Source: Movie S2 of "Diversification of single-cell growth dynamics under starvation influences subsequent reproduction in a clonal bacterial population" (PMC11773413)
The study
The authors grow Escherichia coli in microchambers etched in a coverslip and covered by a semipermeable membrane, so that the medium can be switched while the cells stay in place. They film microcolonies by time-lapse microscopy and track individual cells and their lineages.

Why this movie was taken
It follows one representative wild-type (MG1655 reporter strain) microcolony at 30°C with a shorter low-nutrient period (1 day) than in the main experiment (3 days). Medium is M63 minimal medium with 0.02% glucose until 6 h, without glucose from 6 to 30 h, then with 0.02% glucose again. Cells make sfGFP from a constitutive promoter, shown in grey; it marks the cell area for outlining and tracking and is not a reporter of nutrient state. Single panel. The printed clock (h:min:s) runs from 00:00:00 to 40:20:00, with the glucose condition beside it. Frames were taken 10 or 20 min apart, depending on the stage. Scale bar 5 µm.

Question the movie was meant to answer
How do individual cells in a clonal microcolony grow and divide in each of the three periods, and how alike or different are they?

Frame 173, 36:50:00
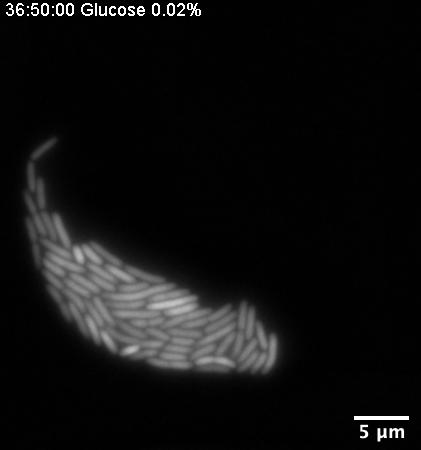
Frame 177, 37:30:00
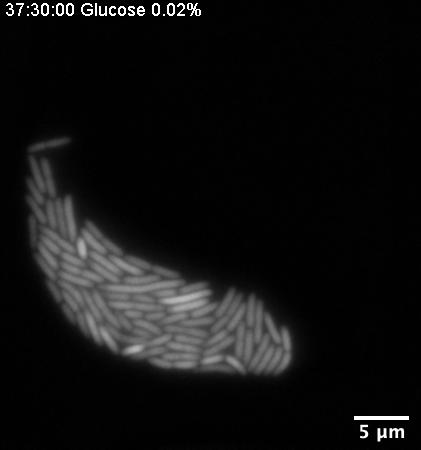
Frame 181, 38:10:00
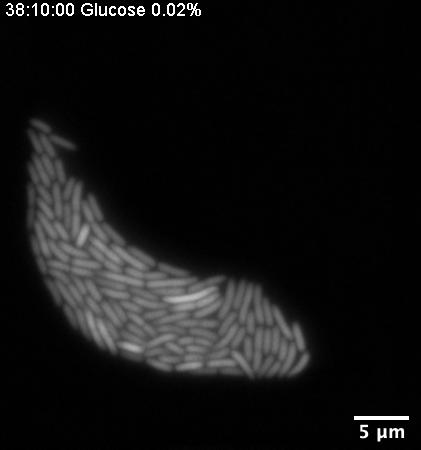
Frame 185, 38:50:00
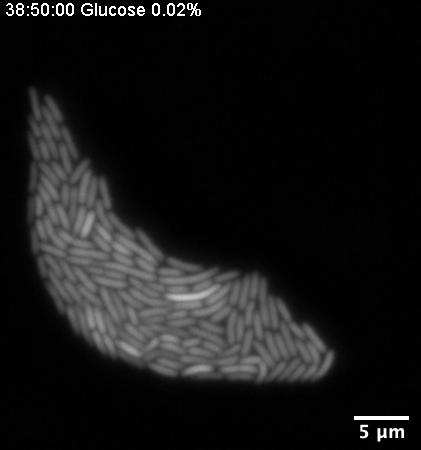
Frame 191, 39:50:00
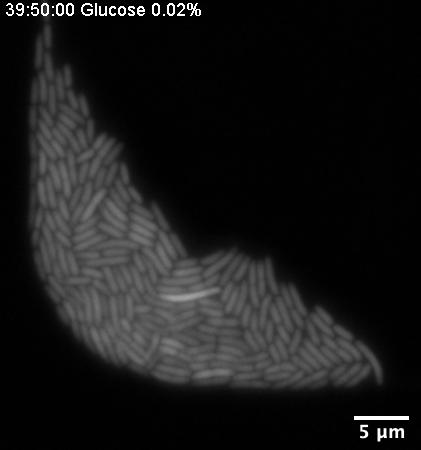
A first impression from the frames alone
A cell restarts growth after starvation, elongates to about 5 µm, then nearly stops while its neighbours keep growing. Frames: this rod is one of two adjacent bright rods before 36:00. It lengthens visibly between about 36:00 and 38:10 to about 5 µm. It then gains little through 40:20, shows no clear septum, narrows, bends and stays brighter than all its neighbours, which grow and divide around it. The other bright rod dims towards its neighbours' level. This is not simply a late starter: it appears to start and then stall. Inference: DNA damage and SOS-blocked division, loss of energy or envelope function, or compression could explain it. The long dim rod nearby that divided by 38:00 shows that length alone does not prevent division.

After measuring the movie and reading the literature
One refed bacterium lengthens slowly without dividing
After a day without sugar, one E. coli cell in one colony nearly doubled in length at a little over half the speed of its sister, and had not divided about ten hours after refeeding, although cells around it had.

The strongest reading, that this bacterium starts growing and then stops, is not established. Between 39:20 and 40:10 every measurement setting shows it lengthening again, by 2.5-6.5 px, with one leaking setting set aside. The movie ends there, and frame 194 nearly repeats frame 193.

What is seen is narrower: one cell in one colony grew slowly after refeeding and did not divide. It was born at about 9:40, during the glucose-free day, and was about 2.9 µm long when glucose returned. Its midline traces as one continuous rod without a lasting septum. It began lengthening around 33:00, earlier than the first reader thought, and grew 1.8-2.0-fold by 40:10.

Over 33:00-35:20 it elongated at 0.11 per hour (0.14 by another method), against 0.21 for its sister and 0.19 for a nearby cell. The adjacent bright rod was slower then, 0.04, but later reached about 0.39 and divided, which the tracer detected. So the rod was slower than 2 of 3 tracked cells at first, and slower than the third once that one started. It slowed to about 0.04 per hour at 37:40-39:20. From 38:20 to 40:10 it gained 3.5-14% while colony area gained about 70%. The sister was tracked only to 35:20; its division at about frame 166 was judged by eye.

The cell remained brightest in the frames sampled. Weak dilution by growth would suffice, but fluorescence content could not be corrected for haze, so synthesis is undetermined. Narrowing could not be measured.

The cause is untested: there is no SOS, FtsZ, nucleoid or energy reporter and no z-stack. Local glucose shortage or compression seems unlikely because nearby cells grew and divided. A very late starter that would divide after filming remains a serious possibility.

The source paper counts regrowth by division, so this cell would be a 'non-regrower', a class described as showing no growth. Figs 1-3 and S7 were viewed; the 1-day panels of S9-S11 were read only as legends. PMC6217170 already reports slow elongation without division when starved cells receive glucose pulses. PMC8858994 reports brief regrowth in dnaK mutants, but a lasting stop is not shown here. No similar rod was seen by eye in 2 of 2 other movies, but the automated screen failed its control, so absence is not established.

What remains is one example showing that 'did not divide' need not mean 'did not grow'. The authors' existing tracks could give its frequency.

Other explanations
Probabilities overlap; they are judgments.
1. Very late starter that would later divide: 0.4. For: paper lag times extend to 600 min (3-day data), filming ends at about 610 min, and length rises again after 39:20. Against: it slowed before that, whereas the adjacent late starter accelerated and divided.
2. SOS / division block: 0.1. For: no septum above 5 µm. Against: SOS filaments usually keep elongating (established knowledge), and nearby cells of 7 µm show that length alone is not abnormal. Untested.
3. Compression: 0.1. For: it becomes interior and bends. Against: already slow near the open edge (to about frame 176), and nearby cells grew. Force not measured.
4. Tilt, defocus or second layer: 0.2 for the plateau. For: colony contrast falls 0.146 to 0.099; the right end is dimmer. Against: the slow early rate is seen in sharper frames, and chambers are about 1 µm deep. No z-stack.
5. Two overlapping cells or tracking swap: under 0.05, against continuous tracing.
6. Dying or depolarised cell: no lysis by 40:10; cannot tell.

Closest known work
PMC6217170 (opened, passages), nearest: starved E. coli given glucose pulses; non-dividing cells elongate more slowly and make less GFP (0.0033 v. 0.0086 µm/min in dividing cells), and FtsZ level limits first division. Same: slow elongation without division on refeeding. Differs: pulsed glucose.

PMC8858994 (opened, passages): immediate, delayed or absent regrowth from stationary phase; in a dnaK mutant 15-20% showed impaired behaviours, including growth for only a short period, 'not observed in wild-type cells'. Differs: mutant, LB; and here a lasting stop is not shown.

PMC4822139 (opened, passages): heterogeneous growth resumption with memory; no elongation-stall case in those passages.

PMC8764555 (abstract only): lon deletion impairs persister resuscitation.

PMC11773413 (source, opened).

Left as new: only one wild-type-reporter example under sustained glucose after 1 day, where growth and division part company.

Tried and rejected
First ridge tracer wandered into neighbours; replaced. Cross-width rejected as unstable, 0.75-6 px, so 'narrows' is untested. Blob screen for similar rods failed its positive control. Gap-subtracted fluorescence is not interpretable because haze changes as the rod moves inward. Frame 170 (outlier), frame 194 (near repeat) and Laplacian setting 1.5/0.1 at frame 193 (78 px, leaks) set aside. Blur test: mostly shortens, but one lenient setting at frame 188 lengthens by 4 px. Two overlapping cells rejected. No saturated pixels from frame 160 on; 13-22 saturated pixels in the whole image in frames 130-150 sampled.

